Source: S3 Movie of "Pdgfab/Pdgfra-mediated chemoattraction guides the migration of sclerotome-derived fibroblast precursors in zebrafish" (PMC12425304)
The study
The authors use mutants, transgenic lines and live imaging in zebrafish embryos to ask whether PDGF signalling (the receptor Pdgfra and its candidate ligands, including Pdgfab) plays a part in the behaviour of cells from the sclerotome, a part of the somite that gives rise to fibroblasts.

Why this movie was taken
It compares living embryos with two, one or no working copies of the ligand gene pdgfab. The mutant allele (sa11805) carries a premature stop codon. Three panels, left to right: pdgfab+/+, pdgfab+/- and pdgfab-/-. All carry nkx3.1:Gal4; UAS:NTR-mCherry, which labels sclerotome cells and their descendants; mCherry is shown in white on black. The trunk near the yolk extension is filmed as confocal z-stacks. In zebrafish the sclerotome has a dorsal and a ventral domain in each somite. Imaging starts at 24 hours post-fertilization, one frame every 20 min for 10 h; the printed clock (hh:mm) runs from 00:00 to 10:00. Scale bar 100 µm.

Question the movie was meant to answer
How do the positions and movements of the labelled cells over time compare between the three genotypes, and in which regions?

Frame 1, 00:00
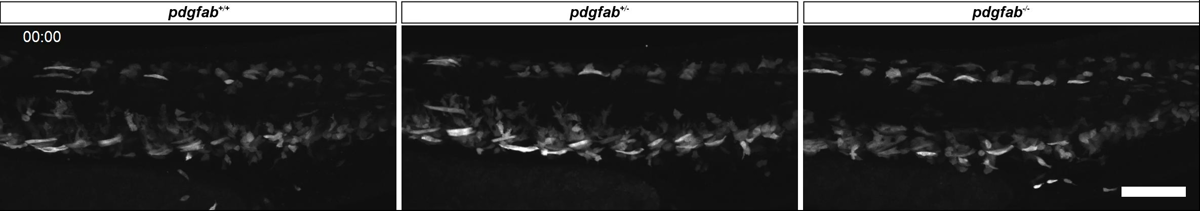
The sclerotome is the part of each somite that supplies trunk fibroblasts, and here its cells and their descendants carry mCherry from the nkx3.1 driver. They lie in two rows along the trunk, a sparse dorsal one and a denser ventral one above the yolk extension. In zebrafish, ventral cells normally leave the somite as mesenchyme and surround the notochord from about 20 hpf, anterior somites first; both domains later contribute tenocytes (PMC6235400). The experiment asks whether Pdgfab, a candidate ligand for Pdgfra, is needed for this movement. Loss of an attractive or motility cue should leave cells near their origin, whereas loss of a survival or proliferation cue should thin them out.

At 24 hpf wild-type and heterozygous ventral cells are already dispersing. Anteriorly, branched cells and processes have entered the band beside the notochord in both; posteriorly that band is still mostly empty, and cells there are angular or stretched dorsally, as motile mesenchyme would be. The mutant has both domains, so sclerotome forms without Pdgfab, but its ventral cells stay almost entirely in their row, even anteriorly. Its field lies about one somite farther posterior, judged by the end of the yolk extension, so one time point cannot separate a migration defect from a difference in age or level. The bright, smooth, lengthwise cells are probably labelled muscle fibres, not migrating fibroblast precursors.

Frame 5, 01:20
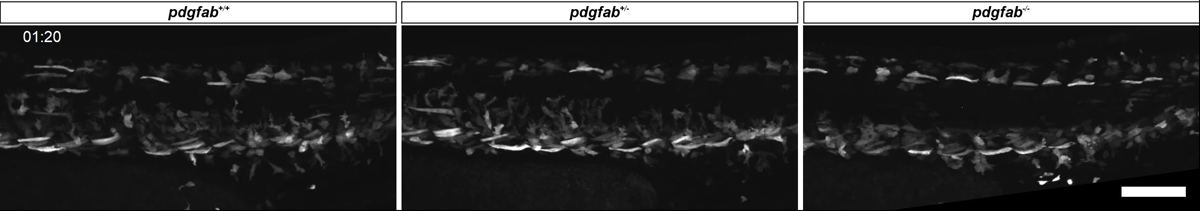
Ventral sclerotome cells in the wild type and heterozygote keep migrating dorsally into the band beside the notochord, now recruiting cells from more posterior somites. In the wild type, several cells that were blocky at first send out a thin, branched dorsal process, and their bodies then narrow and follow. Their tips advance by roughly 10–20 µm in 80 min, as expected of mesenchyme crawling with actin-driven protrusions. In the heterozygote, cells from successive somites form a comb of upright processes, further advanced anteriorly, which fits the older age of anterior somites. One pdgfab copy therefore seems enough so far.

The mutant's ventral cells change shape but stay in a compact row with a sharp upper edge. Anteriorly, one or two pointed cells rise slightly above it, yet their tips gain almost nothing in 80 min. A difference in level along the trunk thus becomes less likely, though not excluded. Some mutant cells still extend below the row, as wild-type cells do, so motility is not lost altogether. Pdgfab probably supports the dorsal route in particular, as a guidance or motility cue. The dorsal domains change little in all three.

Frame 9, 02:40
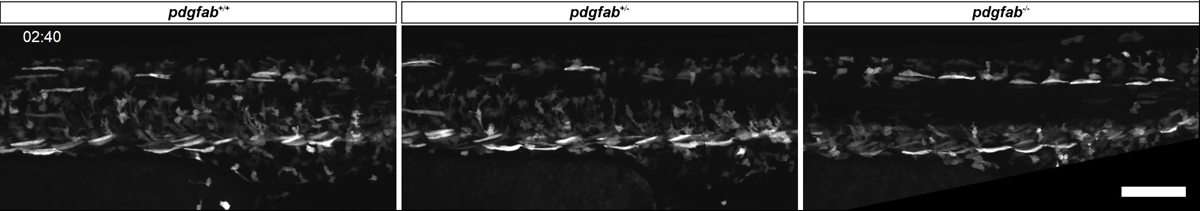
Dorsal migration is now spreading posteriorly in wild type and heterozygote. Wild-type ventral sclerotome cells occupy much of the band beside the notochord as separate, branched cells, and heterozygous posterior somites now raise upright processes as anterior ones did earlier. Younger somites thus appear to repeat the same programme with a delay, and one *pdgfab* copy still looks sufficient.

The mutant's band stays almost empty, although its cells are active. Mid-trunk, a cell stands up within the ventral row without leaving it. At the anterior end, where somites are oldest, two ventral cells push slender processes roughly 20–30 µm above the row, the first clear dorsal steps in this embryo. Below the row, a branched cell rounds into two bright, adjacent bodies by 02:40, probably a division. Dorsal sclerotome cells also extend processes in the mutant, so that domain is not static. Protrusion therefore persists without Pdgfab; what fails in most cells is sustained dorsal advance, favouring a directional or migration-promoting role. The mutant's lowest cells leave the cropped field, so their disappearance is not evidence of death.

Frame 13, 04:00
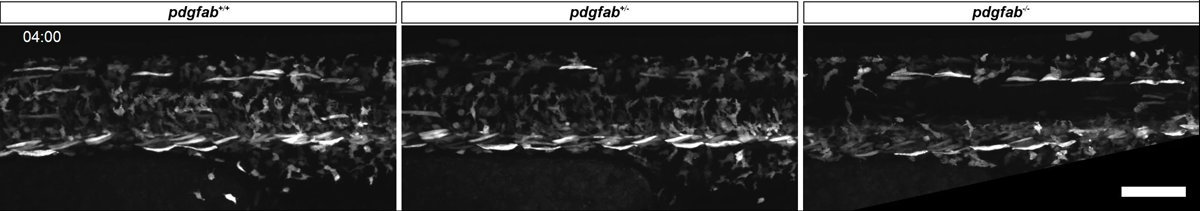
Wild-type and heterozygous ventral sclerotome cells are moving from invading the band beside the notochord to filling it. In posterior heterozygous somites, the upright cells thicken and branch sideways near the band's upper edge, so the front now spreads along that level as well as climbing. In the wild type, slender cells join into an arch-like arrangement while the muscle fibres beside them stay put. This fits mesenchyme settling around the notochord, though the surface contacted cannot be resolved. From above, dorsal-domain cells in both genotypes start reaching ventrally toward this front.

The mutant's ventral cells mostly stay in their row, and the band remains nearly empty 4 h on, which makes a brief delay less likely. One anterior ventral cell is an exception: its tip climbs roughly 20 µm further from 02:40 to 04:00, and its slender body now spans much of the band, joined to the row only by a thin tail. Just above it, a dorsal-domain cell extends ventrally and branches by 15–20 µm, as its wild-type and heterozygous counterparts do. Ventral spreading from the dorsal domain therefore persists without Pdgfab, and the defect falls mainly on dorsal advance from the ventral domain, where it is strong but not absolute. Whether Pdgfab guides these cells or permits their movement remains open.

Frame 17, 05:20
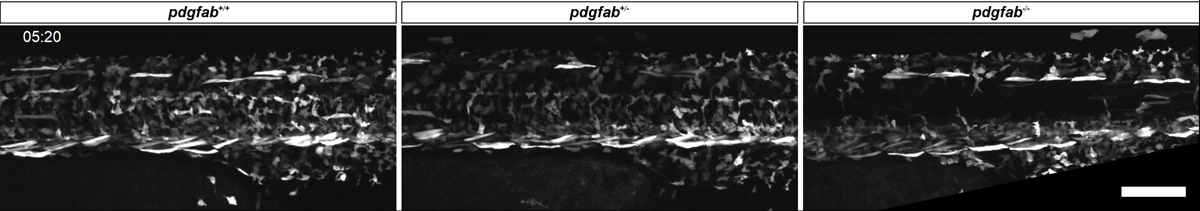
Wild-type and heterozygous sclerotome cells are now rearranging beside the notochord, where advance from below has largely finished, while dorsal-domain cells come down at the level of the neural tube to meet them. Wild-type cells branch sideways along the band's upper edge and contact or overlap one another. Heterozygous cells form a similar ladder of upright and lengthwise processes, and above it several dorsal cells curve ventrally until they nearly touch it. This may be the start of a network fed from both domains, though fate is not shown. Above the wild-type band, a two-lobed dorsal-domain cell separates into two bodies, the lower one settling more ventrally. Neither rounds up beforehand, so two overlapping cells moving apart fits better than a division.

The mutant band remains mostly empty, but its anterior climbing cell loses its link to the row by 04:40. By 05:20 its lower end lies well above the row and its tip is beside a dorsal-domain cell, so a mutant cell can cross the notochord level completely. Farther back, a mid-trunk ventral cell raises a thin process that advances roughly 20 µm into the band, mostly after 04:40, and a posterior one does likewise. A mid-trunk dorsal cell sends a forked process ventrally. The band is therefore not impassable without Pdgfab; dorsal entry is rare and late, perhaps because another ligand or cue partly substitutes.

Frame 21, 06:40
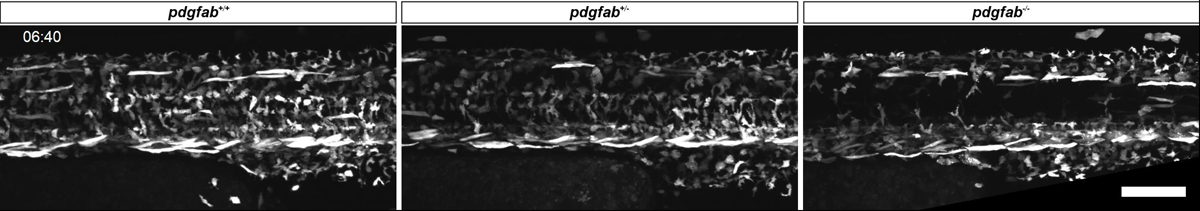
Wild-type and heterozygous sclerotome cells are now mainly consolidating beside the notochord: the filled band keeps its upright and lengthwise branches, which remodel locally with little net advance. Proliferation accompanies this. In the wild type, two dorsal-domain cells and then one in the band each round up and brighten for a single frame before spreading again, as mesenchyme does at mitosis, although the daughters cannot be followed.

In the mutant, a second cell makes the dorsal step. A posterior ventral cell already had a thin process in the band. Its body appears to move up into that process by 06:00, leaving a narrow strand behind, then spreads branches near mid-band. The body rises roughly 20 µm while the tip gains much less, as when mesenchyme anchors its front and then pulls the body forward. Whether the material below is its tail or a follower is unclear. Anteriorly, several other cells stand upright and branch but barely climb. Loss of Pdgfab thus seems to make entry rare and late rather than disable the crawling machinery.

A shift of the cropped field by 05:40 reveals many branched mutant cells below the row. Their earlier disappearance is thus explained by cropping, and ventral dispersal persists.

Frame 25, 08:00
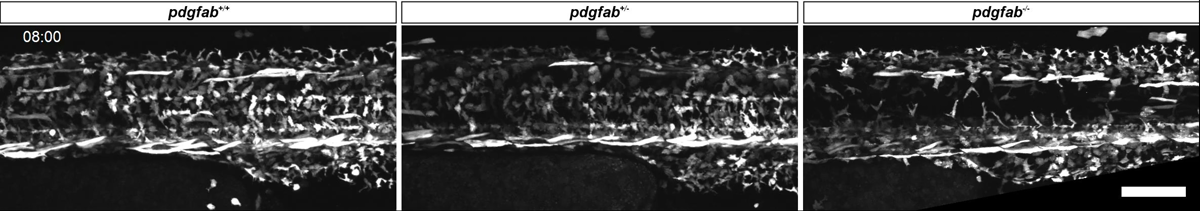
The mutant's ventral sclerotome cells are now entering the notochord-side band more often, with several slender upright processes rising from mid-trunk somites by 08:00, mostly since 07:20. The mid-trunk cell that had been stretching upward without advancing now completes the step: it lets go of the row by 07:20, its tail retracts, and it stands free in mid-band. Farther back, another ventral cell fans a process upward by 10–15 µm in the last 20 min. The strand left by the posterior climbing cell breaks by 07:20. Its upper part compacts and rises a little toward the dorsal domain, while the lower part persists and branches near the row. That favours two cells, a leader and a follower, over a body and its tail, although a division is possible.

Dorsal-domain cells also occupy the gap: one mid-trunk cell keeps its forked ventral extension, a neighbour lengthens ventrally, and a thin posterior process grows roughly 15 µm. Entry without Pdgfab is therefore delayed and inefficient rather than blocked, perhaps aided by another ligand. The mutant band stays sparse, however, while wild-type and heterozygous networks beside the notochord, already filled, mainly remodel locally.

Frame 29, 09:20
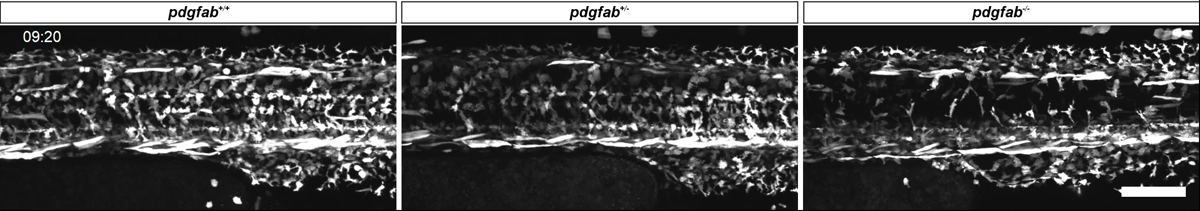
Without Pdgfab, ventral sclerotome cells continue to enter the notochord-side band one at a time. In a posterior mutant somite, a ventral cell starts with a forked process rooted in the row. By 08:20 its broad base has narrowed to a slender strand, and by 09:20 most of its bright material lies in the band, with a branched tip roughly 10–15 µm farther dorsal. This looks like another cell anchoring its front and drawing its body after it, though a thin link to the row may remain.

Other mutant cells gain little ground: those just above the mid-trunk row branch without climbing much, and a neighbouring posterior cell thickens while its tip stalls. The mid-trunk dorsal-domain fork holds its ventral reach, close to cells rising from below. Entry thus stays inefficient, and the band remains sparse. Wild-type and heterozygous networks only remodel locally.

The cropped field shifts again by 09:20, showing branched mutant cells below the row, so the ventral route remains well populated without Pdgfab.

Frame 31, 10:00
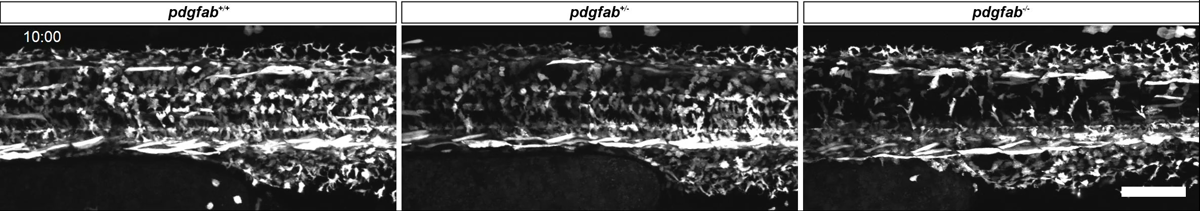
The wild-type and heterozygous sclerotome networks now hold their form. In the heterozygote's posterior trunk, the upright and lengthwise branches beside the notochord keep nearly the same anchor points for 40 min. A speckled patch among them changes texture again from frame to frame, as it has for hours, so it marks no particular event; movement in depth would explain it.

The mutant's upright cells also mostly keep their places. One posterior cell thickens and its tip gains a few micrometres, while others reshape branches without filling the gaps between them. The late entries therefore do not catch up by 10 h: judged against each embryo's own ventral row, labelled cells cover roughly 45% of the notochord-side band in wild type, 35% in the heterozygote and 15% in the mutant. Labelled mutant cells nevertheless remain plentiful along the dorsal margin and below the ventral row. This regional difference supports a role for Pdgfab in efficient dorsal migration around the notochord, with one copy largely sufficient in this embryo. Reduced proliferation or survival within that region could still contribute, and one embryo per genotype cannot show whether the gap between wild type and heterozygote is real or how variable the defect is.

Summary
The sclerotome sends out motile mesenchyme that spreads through the trunk as fibroblast precursors. At 00:00, mCherry-labelled cells occupy dorsal and ventral domains in all three embryos, so Pdgfab is not needed to form them. In wild type and heterozygote, ventral cells have already entered the notochord-side band anteriorly. More posterior cells follow by extending thin dorsal processes that their bodies enter. Band coverage levels off by about 04:00 in wild type and 05:20 in the heterozygote, while dorsal-domain cells descend at neural-tube level to meet it; later changes are mainly local remodelling.

Without Pdgfab, cells still extend processes, but the band is almost empty at 02:40 and mostly empty at 05:20. Isolated cells do enter: one anterior cell leaves the row by 04:40, a posterior body rises by 06:00, and several upright cells are present at 08:00. The band remains sparse at 10:00, while branched cells populate the dorsal margin and the region below the ventral row. Pdgfab therefore probably promotes dorsal migration in particular, as guidance or as a permissive motility signal. In earlier embryos *pdgfab* transcripts are enriched in the central nervous system and ventral sclerotome (PMC10690055), so both a dorsal and a local source are conceivable. mCherry brightens over time, so intensity does not measure cell number.

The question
The movie answers the question partly: clearly for position, less so for cause. Wild-type and heterozygous cells behave alike, moving dorsally from the ventral domain and filling the notochord-side band (compare 00:00, 02:40 and 05:20). Mutant cells largely stay in the ventral row, enter late and singly, and leave the band sparse. Scaled to each embryo's own ventral row, coverage in wild type, heterozygote and mutant is about 45, 30 and 2% at 02:40, and 45, 35 and 15% at 10:00. The mutant field lies about one somite farther posterior, but even its anterior half stays emptier than the posterior half of the others, so level alone does not explain the defect. The dorsal margin and ventral region appear largely spared, although the mutant's lower field is cropped for part of the movie. Slow entry of visible cells supports a migration defect, but reduced proliferation or survival could contribute. One embryo per genotype, without tracking, cannot establish variability or whether the heterozygote's lower coverage is a real effect.

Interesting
1. Late upright mutant cells stand alone at 08:00, some nearly one somite apart but the mid-trunk ones only 15–40 µm apart, closer than one per somite. Somite boundaries or intersegmental vessels could therefore guide only some of them; in other work, sclerotome cells fill the space between muscle, spinal cord and notochord even without those vessels (PMC7644104). Confidence is low. Image mutants with boundary, vessel and tenocyte markers, using depth views.

2. Star-shaped cells line the dorsal margin and populate the region below the ventral row in every genotype by 10:00. Dorsal sclerotome is known to give fin mesenchyme (PMC6235400), and in the tail Pdgfra is needed for ventral stromal migration and for fin mesenchyme (PMC9977867). Sparing here may mean that another ligand, perhaps Pdgfaa, whose transcripts appear in trunk epidermis (PMC10690055), serves these routes. Confidence is moderate for sparing, low for the ligand. Count these cells in *pdgfaa*, double-ligand and *pdgfra* mutants.

3. Dorsal-domain cells reach ventrally in all three embryos (04:00–05:20), yet in the mutant they meet few ventral cells and some hold long forked processes there (05:20, 08:00). The dorsal domain may need Pdgfab less than the ventral one, or missing neighbours may leave its cells uninhibited by contact. Confidence is low. Track dorsal and ventral cells separately in each genotype, and ablate ventral sclerotome in wild type to see whether dorsal cells extend further.

